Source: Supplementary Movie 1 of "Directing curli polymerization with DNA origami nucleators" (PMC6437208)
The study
The authors work in vitro, without cells, on curli, the amyloid fibres of Escherichia coli biofilms. CsgA is the major curli subunit and CsgB the minor one. They attach His-tagged CsgB to chosen sites on triangular DNA origami (edge about 120 nm, height about 1.5 nm), add soluble CsgA monomers, and image with high-speed atomic force microscopy (AFM).

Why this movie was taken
It is an early, low-concentration condition (500 nM CsgA according to the movie description; the main text cites the movie alongside 1.0 µM). The triangles are DNA origami, designed to carry CsgB at a vertex; which vertex is not marked. Sample on mica in TAE buffer with 12.5 mM Mg2+, pH 8.0, tapping mode. There is no fluorescent marker; the colour is an AFM signal, probably height with brighter meaning taller, but no colour key is given. Single panel, 6 s per frame, 2 min in total; stated field 400 nm × 400 nm, possibly cropped. Scale bar 100 nm.

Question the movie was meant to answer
Does anything change on or around the origami and the mica over this time, and if so, where and when?

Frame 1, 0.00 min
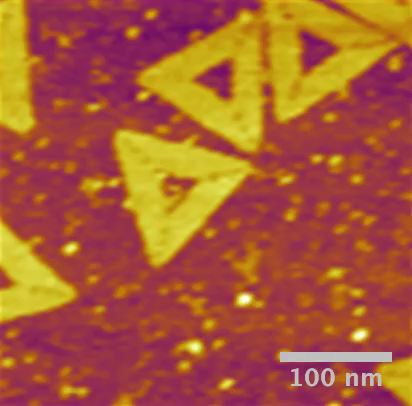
In E. coli, CsgA is secreted as a largely disordered monomer. CsgB, held at the cell surface, gives it a template, and CsgA folds into a β-rich form and stacks into curli amyloid. Here a DNA origami triangle stands in for the cell surface, carrying His-tagged CsgB at a designed vertex, and Mg2+ bridges the negatively charged DNA to negatively charged mica. The movie asks whether soluble CsgA, at a low concentration, begins to assemble at the CsgB or anywhere else within two minutes.

At the start the scaffolds are intact: three whole or nearly whole triangles lie flat with straight arms and open centres, and others are cut by the field edge. No fibre extends from any vertex or crosses the mica. The mica between the triangles is scattered with small particles, a few of them taller. These are probably adsorbed CsgA monomers or small oligomers, but free CsgB, stray DNA staples or buffer deposits would look similar. One lies inside the central triangle's opening and a short cluster abuts its side, contacts that could be chance adsorption. No vertex carries a feature that clearly identifies CsgB; a small protein on DNA may add little height. So any nucleation has yet to produce a visible fibril, and later frames must show whether particles persist, exchange or elongate.

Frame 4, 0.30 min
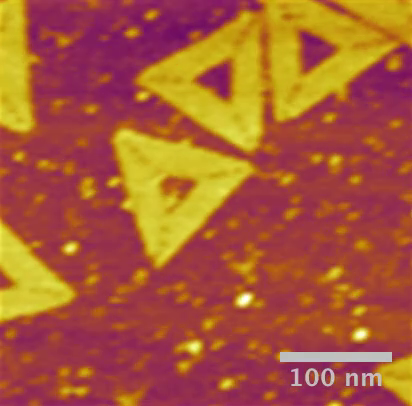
Most CsgA-sized particles on the mica stay put while a minority shift, arrive or leave, and no fibril forms, so over these 18 s the system shows adsorption and not templated growth. About three quarters of the particles seen at the start still lie at the same spots. The cluster beside the central triangle loses its bridge to the particle at the triangle's side within the first 6 s, then becomes a compact two-lobed body that stays separate, which weakens any reading of it as an early fibre rooted on the origami. A particle settles just off that triangle's lower vertex by 0.10 min and stays, and the material inside the opening changes shape.

Taller bodies also touch down briefly: a row of short streaks on open mica beyond the upper triangle at 0.10 min, and another at the field edge at 0.20 min, each gone within 6 s. They are probably CsgA oligomers held too loosely to resist the scanning tip, or material the tip carries. The tallest settled particles do not lengthen, as expected of firmly bound oligomers or debris. The triangles stay intact. A faint, low tail lies off the central triangle's vertex facing open mica, perhaps a loose DNA strand or flexible protein; it is much lower than the DNA and does not extend.

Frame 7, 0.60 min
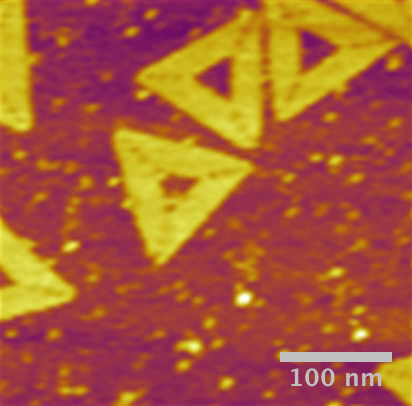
Most particles on the mica still hold their places and only a few rearrange, so there is binding here but no assembly into a fibril. The particle near the central triangle's lower vertex is gone by 0.40 min. The two-lobed cluster briefly reaches back toward that triangle's side, then breaks down to a smaller spot. A loose row of separate particles now lies between it and a taller particle; seen in one frame, this is better read as chance adsorption than a fibre.

The DNA edges carry small attachments. The partly visible triangle nearest that row had one bump on its side at the start; this fades at 0.40 min, returns at 0.50 min, and a second bump joins it nearer the vertex, both still there at 0.60 min. The bump and the stub on two sides of the central triangle have also been present since the start. In its opening, material now spans the lower corner. These could be CsgA held at DNA edges, perhaps through Mg2+, though loose helix ends or staple strands would look similar and would explain why some were there from the first frame. They lie on sides, not at the designed vertex position, and no vertex elongates, so they do not indicate CsgB templating.

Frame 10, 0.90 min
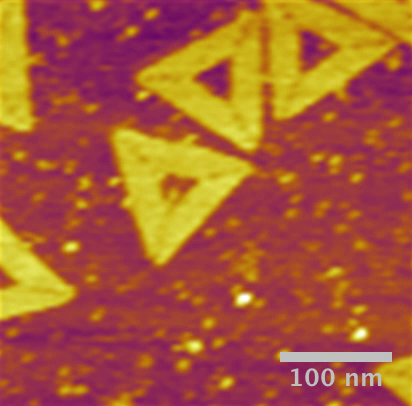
CsgA-sized particles remain scattered and mostly fixed on the mica without joining end to end, so there is still no templated growth. The loose row beside the central triangle did not hold: its low spots give way within 6 s to one compact particle that then stays, which supports chance adsorption over a young fibre. The tallest particles keep their positions and gain no length, as expected of firmly bound oligomers or debris rather than growing seeds.

Contact with the DNA is uneven. The second bump on the partly visible triangle is gone by 0.70 min after about 12 s, while the one present at the start remains, now forked. The bridge across the central triangle's opening has become a short finger from its lower corner. A small, low particle becomes distinct inside the upper-right triangle's opening from about 0.80 min, perhaps CsgA caught between the arms or a loose strand. The stub on the central triangle's upper side persists at the same short length; it could be bound protein or a loose DNA end. The vertices remain bare of fibrils, so any CsgB there has not started visible elongation, probably because nucleation is slow at this CsgA concentration.

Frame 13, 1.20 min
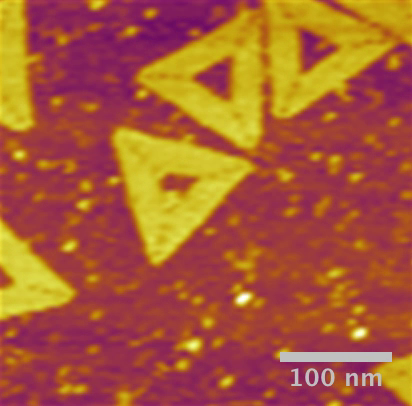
The DNA edges and one vertex exchange small amounts of material, with no sign of templated growth. A bump on the central triangle's side, just below a neighbouring particle, has been there since the start; it holds through 1.00 min and is gone by 1.10 min, so an attachment that lasted at least a minute has let go or been knocked off by the tip. At 1.00 min the triangle's vertex facing open mica briefly carries extra low material, about 10 nm long, which has dropped back by 1.10 min. This could be CsgA meeting CsgB for a moment or a flexible strand lying down; it did not stay.

The stub on the upper side dims a little at 1.20 min but remains, which favours loosely held protein or a mobile DNA end over a growing fibre. Inside the opening, the finger gives way to a broader lobe across the lower corner, so that material stays but keeps rearranging. On the mica, most particles keep their places, and a diffuse patch resolves into one compact particle by 1.00 min and stays. The particle beside the upper triangle's vertex persists throughout without lengthening; it could be CsgB or bound CsgA, but its identity and attachment are unproven. Any nucleus present is not visibly elongating.

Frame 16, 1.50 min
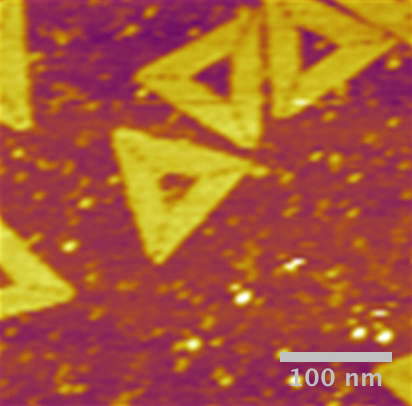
A body attaches at the central triangle's vertex facing open mica, the first lasting change at a vertex. It appears between 1.30 and 1.40 min, already joined to the DNA by a slightly lower neck, reaches about 13 nm beyond the old tip and stands about as tall as the origami; at 1.50 min it is unchanged. It sits where a faint, low tail had lain since the start. That fits CsgA captured by a flexible CsgB tether, but a loose helix end settling flat or chance adsorption would also fit, and the designed vertex is unmarked. Arriving at full length within 6 s is binding or rearrangement, not gradual fibre growth.

Taller bodies now land more often than in the first 12 s, when a few passed through. Two flickering specks touch the central triangle's lower side at 1.40 min and are gone 6 s later. By 1.50 min several sit on open mica, one beside a long-standing tall particle, and one on the upper-right triangle's arm. With no smaller precursor, they are probably preformed CsgA oligomers from solution, though tip-carried material could look the same.

On the mica near the upper triangle, a faint thread about 30 to 40 nm long, lower than the DNA, appears and changes shape between frames. It may be a stray DNA strand or unfolded protein; it is too low and flexible for a curli fibril. No fibril is visible.

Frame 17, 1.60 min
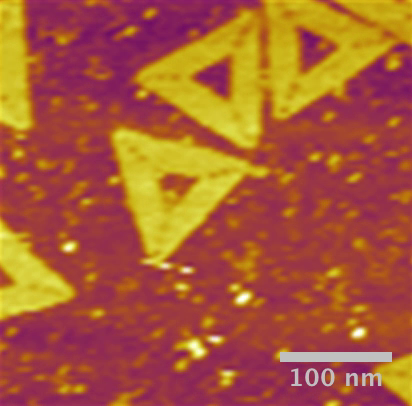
The tall bodies that have begun arriving mostly fail to stay, so the system now shows brief landings and releases rather than assembly. Within 6 s the two-part body on open mica, the one on the upper-right triangle's arm and the one beside the long-standing tall particle have all gone, while that older particle remains.

New bodies appear elsewhere. Short streaks, offset from one another, trail away from the central triangle's lower vertex. They are probably one or two CsgA oligomers hopping or being pushed by the tip as it scans, since a bound fibre would be continuous. Their contact with that vertex could be a passing encounter with CsgB or with DNA alone. A persistent tall particle below gains a second lobe, perhaps a captured oligomer, but one frame cannot show that they have joined. The older particle beside the partly visible triangle has become taller since 1.30 min, slightly above its level at the start, which could be an oligomer adding to it.

The body at the central triangle's vertex facing open mica is still joined to the DNA and reaches no further than when it arrived. Its third consecutive frame makes stable binding more likely and growth less so. The faint thread near the upper triangle has shifted and curled, as a loosely adsorbed flexible strand would.

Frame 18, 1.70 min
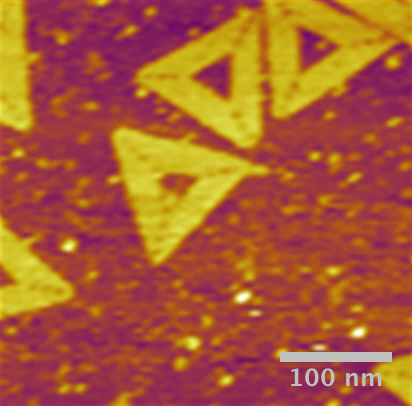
The tall bodies are still landing and leaving without building anything. All the streaked material at the central triangle's lower vertex is gone within 6 s, leaving bare DNA, so that contact was passing and gives no sign of capture by CsgB. The second lobe on the tall particle below is also lost, so the two had not joined stably. Two new short streaks on the mica, one beside a long-standing tall particle, are probably further CsgA oligomers caught during brief contact, although tip-carried material remains possible.

The exception is the body at the central triangle's vertex facing open mica. It has stayed joined to the DNA since 1.40 min; its neck now looks fuller, so it reads as a short, tapered projection, but its tip is where it was. Stable binding without growth fits CsgA held by CsgB, but also protein on bare DNA or a loose helix end. Scan-line noise across the middle and lower field makes the finest changes on the mica unreliable here. No fibril is visible.

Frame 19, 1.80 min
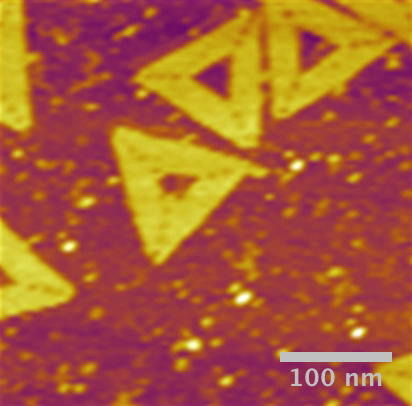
CsgA-sized bodies are still landing and leaving, and the one lasting attachment at a vertex is holding without growing. The projection at the central triangle's vertex facing open mica tilts slightly but reaches no further, which fits a held protein or a loose helix end better than a fibre gaining subunits.

A new tall body, probably a preformed CsgA oligomer, has landed about 25 nm beyond that projection among small particles that were already there. A clear gap separates it from the projection, so it is a neighbour and not an extension. Both short streaks from 6 s ago are gone, as expected of brief contacts.

The long-standing tall particles keep their places, and the one with a short side tail is no taller than in the first frames, so it shows no uptake. A smaller particle beside the central triangle's left side does stand taller than in the last two frames; it may have gained material, but its height has varied before. The faint thread near the upper triangle is now drawn out to about 40 nm, still much lower than the DNA. With the scan-line noise cleared, the particles are plainly separate and no fibril is visible.

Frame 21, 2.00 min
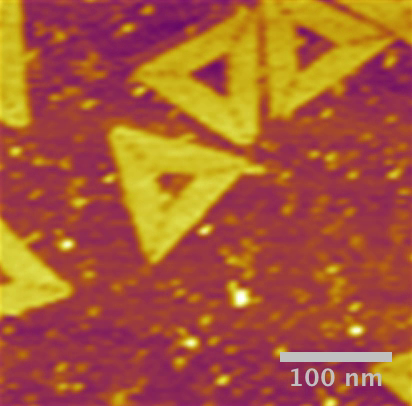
The CsgA system ends these two minutes still without visible fibril growth. The tall body beyond the central triangle's projection is gone within 6 s; another lands beside the upper-right triangle's lower arm, about 40 nm from its vertex, at 1.90 min and is also lost by 2.00 min, as expected of weakly held oligomers. A small particle beside the central triangle's lower side, in place since the start, becomes abruptly taller at 1.90 min and stays so at 2.00 min. An oligomer may have added to it or replaced it, but it does not lengthen.

The projection itself has persisted since 1.40 min at an unchanged reach of about 13 nm, so it shows lasting attachment and not elongation. The tallest particle on the mica becomes broader and blockier and merges with a small neighbour that had been standing out since 1.40 min. This could be oligomers joining, though the whole field shifts about 4 nm in this last frame and one frame cannot confirm it.

The upper-right triangle's lower vertex now looks notched, perhaps from frayed helices, tip disturbance or the same drift. Any CsgB present has not started visible growth, plausibly because nucleation is slow at low CsgA.

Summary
In *E. coli*, surface-held CsgB templates the folding of secreted CsgA into curli amyloid. Here DNA origami carrying CsgB at an unmarked vertex replaces the cell surface, and Mg2+ probably bridges the DNA to mica. Over two minutes the system shows adsorption, limited exchange and one lasting new attachment at a vertex, but no visible fibril growth. From 0.00 min, small particles, probably CsgA monomers or oligomers, lie scattered on the mica, and about 70% are still at the same spots at 2.00 min. Attachments at DNA edges differ in lifetime: a stub on the central triangle lasts throughout, a side bump present from the start is lost at 1.10 min, and others last seconds. Taller bodies, probably preformed oligomers, touch down briefly at 0.10 and 0.20 min and much more often from 1.40 to 1.90 min, mostly leaving within 6 s. One central-triangle vertex gains a body joined to the DNA at 1.40 min, which persists to 2.00 min without lengthening. The scaffolds stay largely intact, although one vertex looks notched in the last, slightly shifted frame.

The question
Yes, things change, but the movie answers the question only partly. On the mica, most particles are fixed; a few rearrange, tall bodies come and go (0.10, 0.20, then 1.40–1.90 min), and a few settled particles become taller late, most clearly the one beside the central triangle's lower side at 1.90 min. On the origami, the clearest change is the attachment at the central triangle's vertex facing open mica, absent through 1.30 min apart from a brief visit at 1.00 min and present from 1.40 to 2.00 min. No fibril is visible on origami or mica. In the paper's recording at 2.0 µM CsgA, fibres stand well above the DNA and one lengthens from about 27 to 97 nm in 1.5 min, so growth of that kind would have been obvious here. The movie cannot show whether the attachment is CsgA on CsgB, because the vertex is unmarked and there is no control without CsgB. CsgA polymerization in bulk solution has a lag before rapid growth (PMC9900396), so two minutes may be too short.

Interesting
1. The vertex projection reaches about 13 nm from its first frame, is about as tall as the DNA, and does not move its tip by more than about 1 nm in 0.6 min. A faint, low tail lay at this same vertex from 0.00 min, and no similar tail is evident at the other vertices examined. It could be a flexible CsgB tether that captured CsgA, or a loose DNA end that settled flat. Persistence is well supported, identity is not. Marking the CsgB vertex, omitting CsgB or CsgA, and imaging longer would test it.

2. Tall bodies cluster late but also occur in the first 12 s, so they are not purely a product of time. CsgA may be forming oligomers in solution that bind mica weakly, but tip-carried material is possible. My confidence in oligomers is low. Freshly filtered CsgA, a no-CsgA control and lower tapping force would separate these.

3. A faint thread, up to about 40 nm long and lower than the DNA, appears on the mica near the upper triangle from about 1.30 min and changes shape in every frame. A stray DNA strand is my first guess, disordered protein the second; curli fibrils in the 2.0 µM recordings are taller and stiffer. Imaging origami alone would tell.

4. Triangle openings behave differently: the central one holds rearranging material throughout, the upper-right one contains a low particle from about 0.80 min that is no longer distinct at 2.00 min, and the upper one stays nearly empty. DNA edges might retain CsgA electrostatically, or loose strands may move. Confidence is low with so few triangles; counting many with and without CsgA, at varied Mg2+, would help.

